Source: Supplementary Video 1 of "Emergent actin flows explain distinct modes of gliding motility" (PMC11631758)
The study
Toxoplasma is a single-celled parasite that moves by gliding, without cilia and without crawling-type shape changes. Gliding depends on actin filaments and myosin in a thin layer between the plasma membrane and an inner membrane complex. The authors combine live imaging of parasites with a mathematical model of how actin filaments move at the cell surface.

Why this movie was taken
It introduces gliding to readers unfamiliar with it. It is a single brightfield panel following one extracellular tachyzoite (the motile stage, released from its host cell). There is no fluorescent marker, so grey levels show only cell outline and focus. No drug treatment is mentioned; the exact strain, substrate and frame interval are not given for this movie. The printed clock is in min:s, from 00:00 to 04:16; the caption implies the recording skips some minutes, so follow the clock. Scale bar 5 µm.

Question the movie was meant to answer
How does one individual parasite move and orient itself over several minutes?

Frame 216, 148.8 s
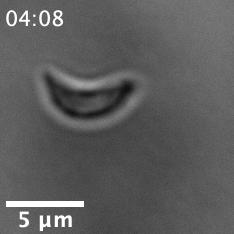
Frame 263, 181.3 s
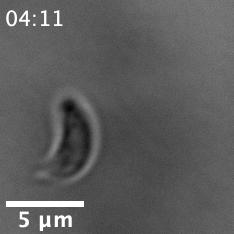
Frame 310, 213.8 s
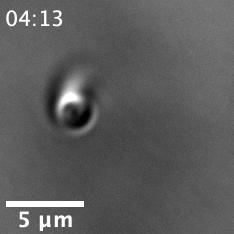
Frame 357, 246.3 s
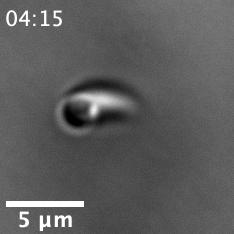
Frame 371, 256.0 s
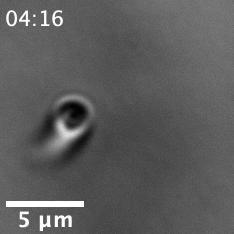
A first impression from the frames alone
The clockwise twirl may begin before the cell stands up, as a reversed sweep of a front that failed to hold its landing. Seen: earlier post-gap cycles end with the front landing to the left and the cell keeping most of that turn. In the fourth, the front points one way at 04:12 (frame 286), then sweeps back clockwise by roughly 120° by frame 297 while the rear hardly moves. The cell is then upright and twirling clockwise by about frames 307-310. The back-swing has the same sense as the twirl and the same pivot. Inference: the switch may start with loss of front or flank grip during the ground phase, so that rolling torque turns into rotation about the rear. Standing upright would then be a consequence, not the cause. At frame 286 the front two-thirds is still defocused with only the rear cap in the near plane, which fits a landing that never took hold. The notes place the start at the upright pitch.

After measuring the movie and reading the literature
A parasite's spin begins before it stands up
In the single switch filmed (1 of 1, one Toxoplasma cell), the change from corkscrewing to spinning on its tail began while the cell was still nearly flat: the front did not come down into the near focal plane as it had in the three earlier cycles, swung back clockwise about an almost stationary tail, and kept turning that way as the cell rose.

This rests on one switch, in one cell, in one movie. Front grip, the proposed cause, could not be tested because brightfield does not show contact.

A corkscrewing Toxoplasma tachyzoite lies down, rolls, lifts its front and flips it over to land again. A twirling one stands on its tail and spins clockwise. Does the spin begin before the cell stands?

In this event, yes. After the fourth flip the front swings counterclockwise until frame 282, then reverses. Every later measured interval is clockwise: 141° over frames 286-297, 181° over 282-298, while the rear stays within about 0.8 µm. The turn runs without reversal into a twirl of about 1.8 turns per second. A second, automated measure places the onset about five frames later. The end-on posture is complete only at about frames 299-304, so turning leads standing by roughly 0.6-1.1 s (50 ms per frame). The pause or reversal that would refute the finding is absent, although the sweep starts slowly.

One contrast in the finding was too strong. All three earlier cycles also swing back clockwise, by 14°, 27° and 11°: the known arc of helical gliding. The fourth differs in size, speed and persistence, not in sense.

Did the front fail to land? In three of three earlier landings its tip darkened to between -70 and -88 grey levels; in the fourth it stopped at about -38, for every search radius tried, while the rear cap kept its darkness. The front therefore did not reach the same near plane. That it lacked adhesion is inference. Against reading too much into this, a similar-looking front at frames 60-63 did come down.

Standing alone was not enough earlier: upright on its posterior (starred in Fig. S1A), the same cell did not turn for 0.55 s. But it was then in patch gliding, a different mode.

A tail that would not release is a live rival. The rear advanced at 0.68 µm/s in the last cycle against 2.04 in the second, but the first, at 1.02 µm/s, continued normally, so this evidence is weak. Parasites with impaired adhesin shedding do mostly twirl.

The source paper says contact position selects the mode and rear contact gives twirling. It dates the twirl at 4:13 but, in what I read, does not examine its onset. What remains new is the order of events in one switch. The 1999 paper that may describe it could not be opened. Contact imaging of many switches would decide.

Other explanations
1) Rear fails to release, front failure secondary. FOR: tracked net rear advance is 0.68 µm/s in the last cycle versus 2.04 µm/s in cycle B; ROM4-suppressed parasites, with impaired adhesin shedding, mostly twirl. AGAINST: cycle A, which continued normally, was also slow at 1.02 µm/s, so the slowing is modest and not clearly special. Adhesion untested. About 0.25; may coexist with the best explanation.
2) The back-swing is only the ordinary helical clockwise arc and twirl torque begins at the upright pitch. FOR: the arc is textbook and present in 3 of 3 earlier cycles; the first 5 frames of the swing (284-288) are as slow as those arcs. AGAINST: from 288 the rate is about ten times higher while the cell is still near-flat, and the total is 181° versus 11-27°. About 0.2.
3) Actin flow state changed before the landing. FOR: the same cell was in patch mode 4 min earlier. AGAINST: no marker here; the source assigns helical gliding and twirling to the same unidirectional state. About 0.05, untested.
4) Focus shift, projection, drift or debris. AGAINST: steady rear cap contrast, no debris seen, turning sustained to the end. About 0.05.

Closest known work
Nearest: PMC11631758 (source, opened): same idea that contact position selects mode and rear contact gives twirl. Left as new: the order of events at one onset (near-flat clockwise turning first, upright second) and the unsettled front before it.
PMC3906025 (opened, passages): clockwise upright twirling; helical cycle as a clockwise arc with 180° roll, apical lift and flip; suggests twirling is a corkscrewing cell tethered by its posterior. Same sense and tether; no onset in passages read.
PMC2858701 (opened, passages): ROM4 suppression makes most parasites twirl; same link of adhesin distribution to twirl, in mutants at about 1 frame/s, without onset kinetics.
PMC5473411 and PMC5242020, opened, passages: adhesion or motor mutants alter gliding; no onset found.
PMC3323635 (opened, passages): Babesia glides helically without twirling.
Hakansson et al. 1999, the classic account, could not be opened and may describe this transition, so novelty is provisional.

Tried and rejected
Farthest-mask-point bearing: captured by the field edge and unreliable once upright; not used. Bright-lobe bearing: invalid before frame 297, used only for the twirl. Strong rear pinning before the switch: an earlier by-eye estimate (4.4 versus 1.5 µm) exaggerated it; tracked speeds show the last cycle (0.68 µm/s) not far below cycle A (1.02 µm/s). Repeated frames excluded. Videos 2, 3, 5 sampled for twirling, none seen.

